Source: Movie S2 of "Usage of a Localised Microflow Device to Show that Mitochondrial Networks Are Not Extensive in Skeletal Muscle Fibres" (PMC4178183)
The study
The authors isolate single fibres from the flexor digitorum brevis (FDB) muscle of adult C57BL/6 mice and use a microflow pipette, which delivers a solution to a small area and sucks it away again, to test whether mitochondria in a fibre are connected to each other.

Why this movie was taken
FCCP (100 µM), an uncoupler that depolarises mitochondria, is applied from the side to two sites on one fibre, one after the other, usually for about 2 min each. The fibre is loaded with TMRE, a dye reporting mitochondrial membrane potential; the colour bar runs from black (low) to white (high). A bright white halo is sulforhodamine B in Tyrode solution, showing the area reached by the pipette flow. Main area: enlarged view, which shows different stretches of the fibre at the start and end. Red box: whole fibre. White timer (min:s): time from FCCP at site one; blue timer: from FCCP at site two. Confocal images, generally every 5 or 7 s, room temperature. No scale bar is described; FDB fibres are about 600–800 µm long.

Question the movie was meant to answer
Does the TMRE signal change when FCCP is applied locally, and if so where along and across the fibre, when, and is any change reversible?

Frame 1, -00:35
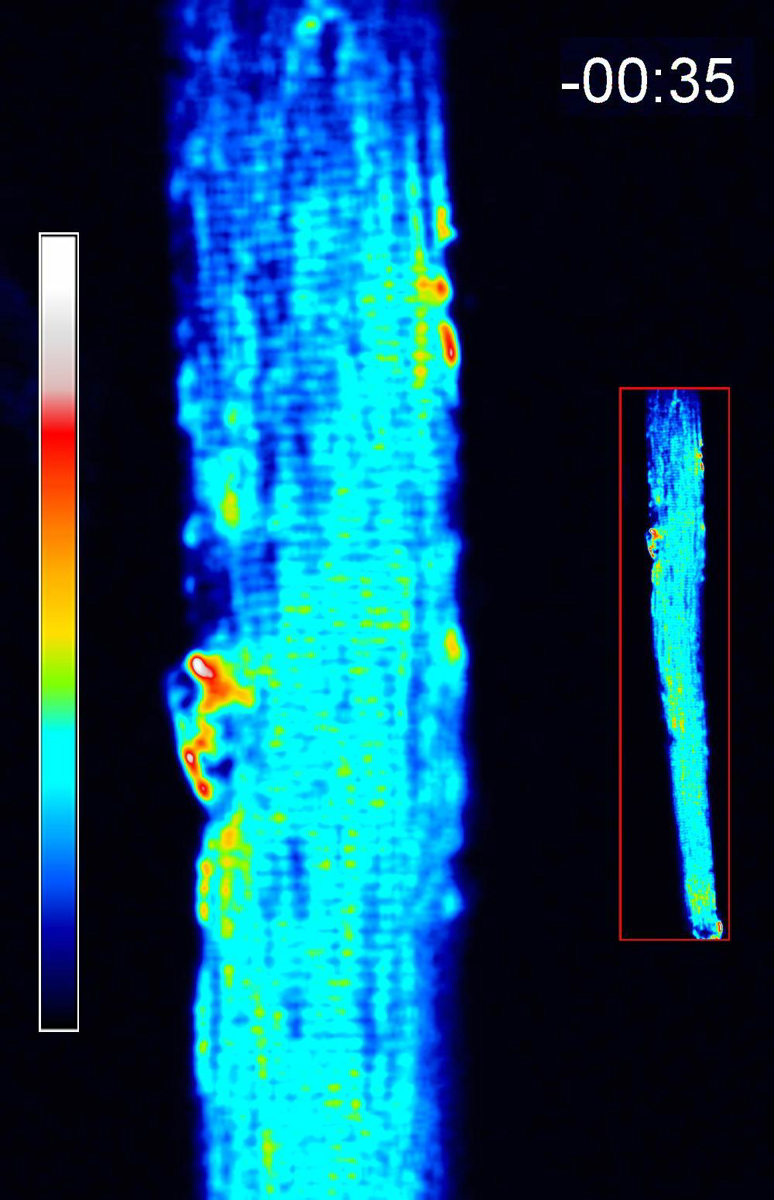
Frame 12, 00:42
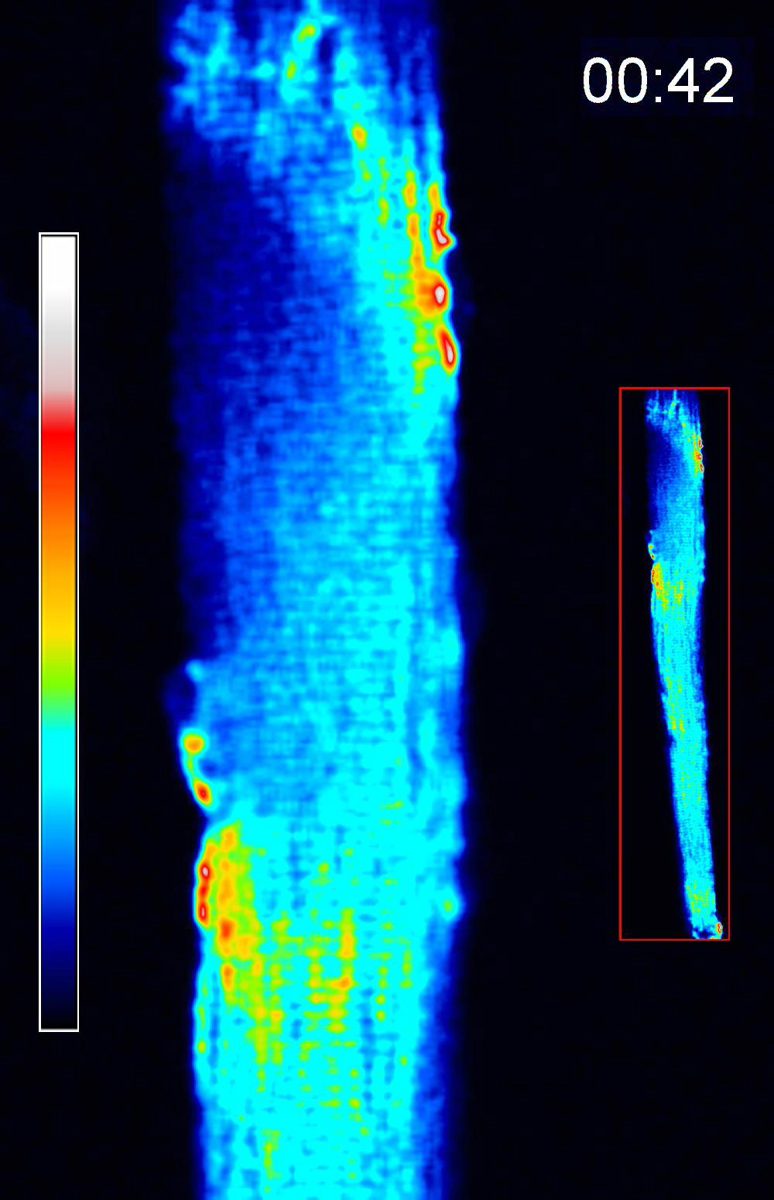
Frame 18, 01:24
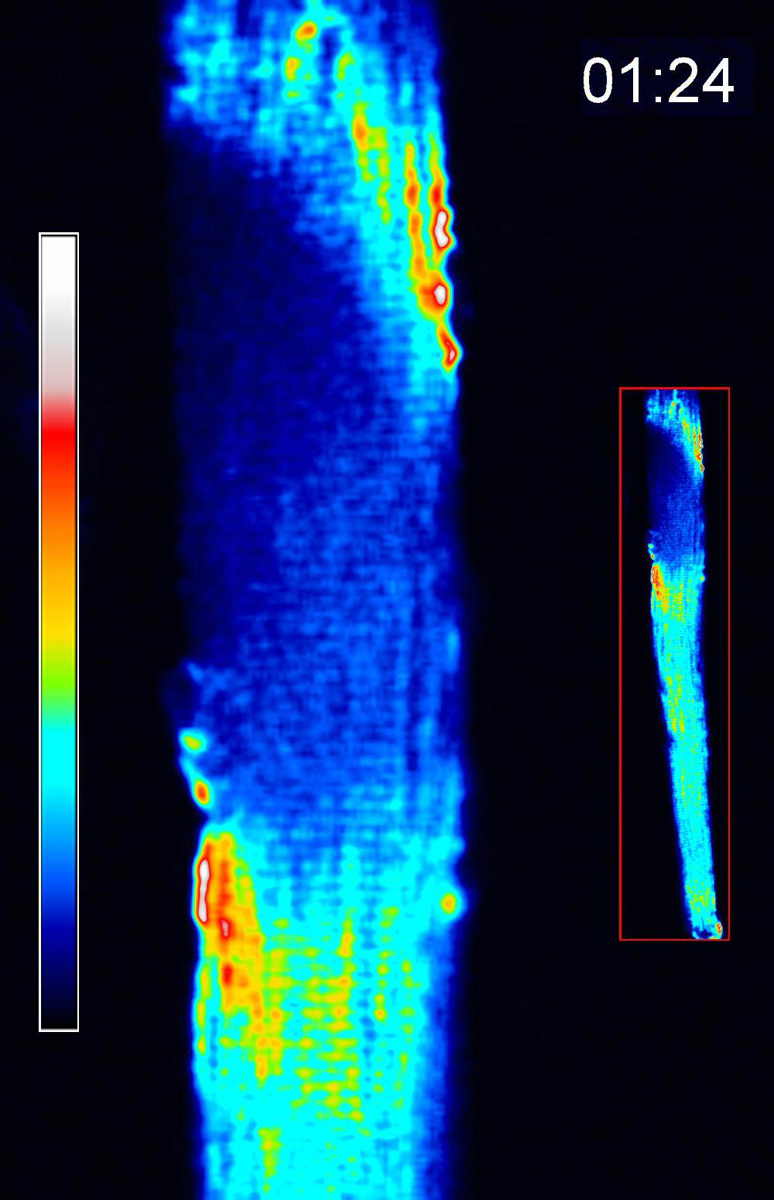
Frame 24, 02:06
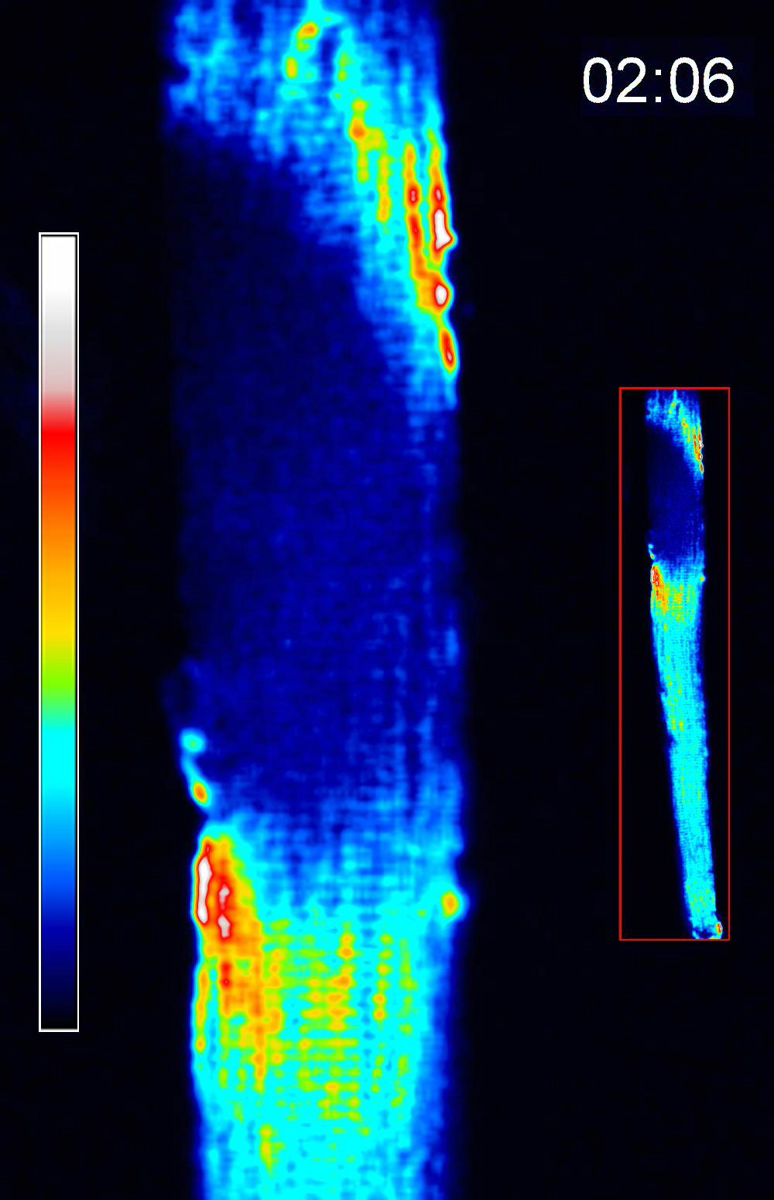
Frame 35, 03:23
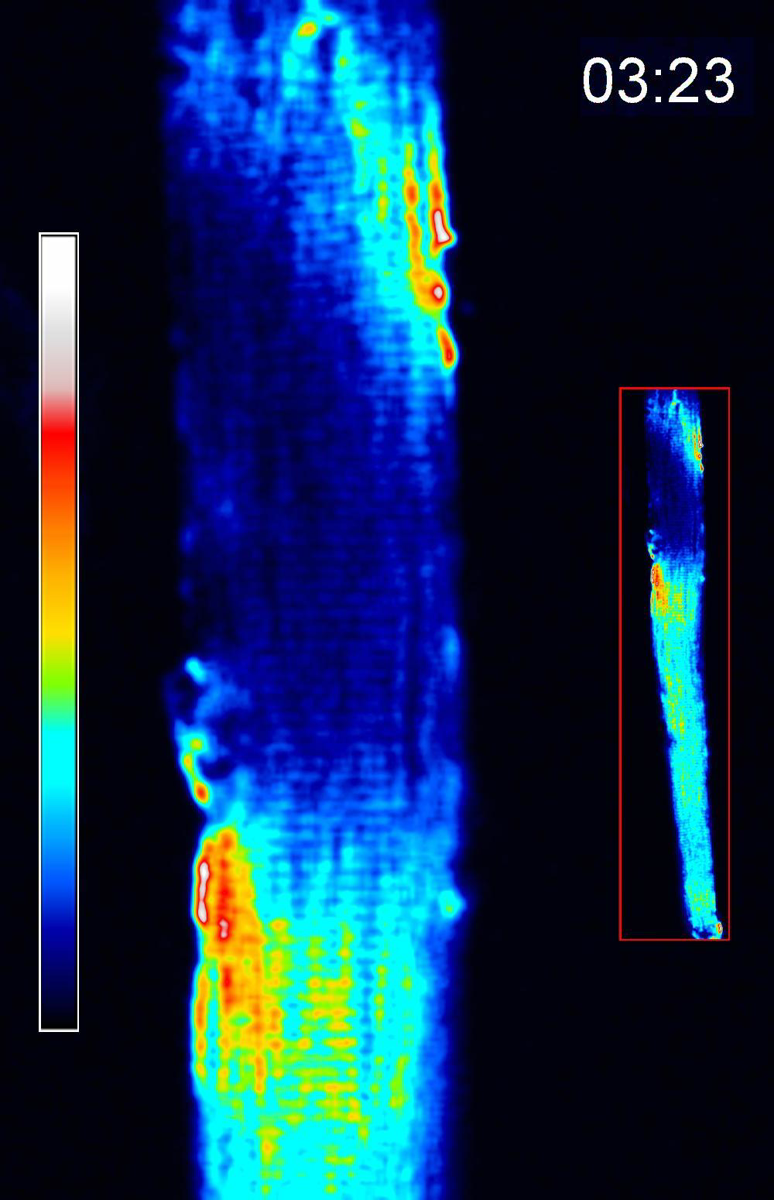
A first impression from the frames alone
One recognisable mitochondrial cluster loses its dye, partly recovers, then refills to about its original level. Seen: the branched edge cluster is among the brightest structures before FCCP, loses most of its TMRE at site one, and returns as small weak spots after about 02:20. During site two it regains much the same outline and reaches the top of the scale. It stays bright to the end. Inference: this is a full depolarise-and-reload cycle in one identifiable set of mitochondria, which argues that FCCP left no lasting loss of potential there. Refilling to the top of the scale also suggests large dye capacity, probably from dense packing.

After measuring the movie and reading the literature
Emptied muscle mitochondria refill with their neighbours' dye
In one muscle fibre, mitochondria emptied of dye by a local drug pulse stayed dim for minutes, although the dye left was back in its mitochondrial pattern, and those near the border refilled to near their starting brightness when a second pulse made the next stretch release its dye.

Untested first: potential was not measured independently, there is no mass marker, and the refill is seen in one fibre of one movie; Movie S1 has a single pulse and cannot test it.

A bright, irregular set of edge mitochondria sits where the two FCCP sites meet. The first reader said it empties, partly recovers and refills. That is in the pixels. Decoded and registered, the whole cluster falls to 0.37 of baseline, sits at 0.48 before the second pulse and climbs to 0.94; its upper arm goes 0.20, 0.33, 0.87. The lower arm never lost most of its dye (0.58). It is the same structure. Untreated distal fibre steps up by 8% at the splice and is then flat; corrected, the cluster peaks at 0.89 and ends at 0.80.

The change is not peculiar to this cluster. Nearby interior rises in 105 of 110 tiles, though only 34 reach 0.8. Refilling moves as an ordered front away from site two in 8 of 8 bands, and nearer bands fall while farther ones rise.

One further test separates 'no potential' from 'no dye'. If potential stays lost, remaining dye should be smeared; if dye is scarce, it should be faint but in the mitochondrial pattern. Pattern contrast near the border fell to 0.40 during the first pulse and was back to 0.96 two minutes after FCCP ended, with brightness still at 0.28. Against this reading, contrast relative to the first frames drops to about 0.6 after refilling, while it matches the final frames well, so the plane or pattern shifted slightly. Contrast is uncalibrated and was measured beside the cluster, not in it.

The reader's inference is thus supported in part: substantial potential returned, but 'no lasting loss' exceeds the data, and the large-capacity idea is untested.

The paper already states both components: adjacent mitochondria take up released TMRE, and weak recovery reflects scarce free dye. It does not mention reloading of emptied site-one mitochondria, and Figure 3D is cropped below the cluster; Figures 1, 4 and 5 do not show the experiment. Neighbour uptake is also reported after microbeam irradiation, and efflux/re-uptake in myotubes.

The result is an overlooked internal test of the authors' own explanation: useful, known in kind, one fibre. Its lesson is that incomplete TMRE return need not mean incomplete repolarisation. A decisive test would repeat two pulses in several fibres and re-supply bath TMRE after washout, with a potential-insensitive marker.

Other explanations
1) Slow repolarisation that happened to coincide with pulse two (about 5%). Against: flat slope beforehand, ordered front, and contrast restored before refill. For: potential not measured independently.
2) Focus, gain or stage change (about 3%). For: an 8% step at the splice and some pattern change in the border after refill. Against: rise starts inside view 2, distal control flat.
3) Free cytosolic TMRE in transit as the whole effect (about 2%). For: it must contribute during pulse two, and border contrast against frames 1-6 falls then. Against: against the final pattern, contrast is 0.92-0.94 by 463-575 s, and the signal persists.
4) A different structure (about 1%): against, a check.
5) Sulforhodamine B uptake (about 1%): halo gone before the rise; bands farthest from site two fill last.
6) Dequenching: unlikely at 0.1 uM loading with fluorescence falling in FCCP; not tested.

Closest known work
Nearest: PMC4178183 (source, opened): same dye transfer to adjacent polarised mitochondria, and the same dye-shortage explanation. Left as new: emptied mitochondria refilling from a second pulse, and pattern contrast back before signal.
PMC5404225 (opened): irradiated mitochondria in cancer cells release TMRE and neighbours take it up. Differs: recipients had not been emptied first.
PMC4244163 (opened at search words): TMRM efflux and re-uptake cycles in mouse myotubes. Differs: spontaneous flickers, no separate dye donor.
PMC9146742 (keyword search only): flicker model; no transfer found.
None of the nine searches returned a two-pulse refill; subscription-only literature was not searched.

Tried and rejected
Front law: distance scales as about t^0.94 with t0 fixed at 407 s; it depends on the chosen start, so no diffusion constant is claimed. Raw image correlation discriminates poorly (0.82 against 0.71 displaced), so the high-pass value is used. Simple striation power has no noise control and was replaced by registered pattern contrast with a flipped null. Absolute mass balance was not trusted: inset bright pixels decode imperfectly, and dye leaves the plane or cell. S1 brightness steps near frames 28, 36 and 42-44 prevent fine kinetics.

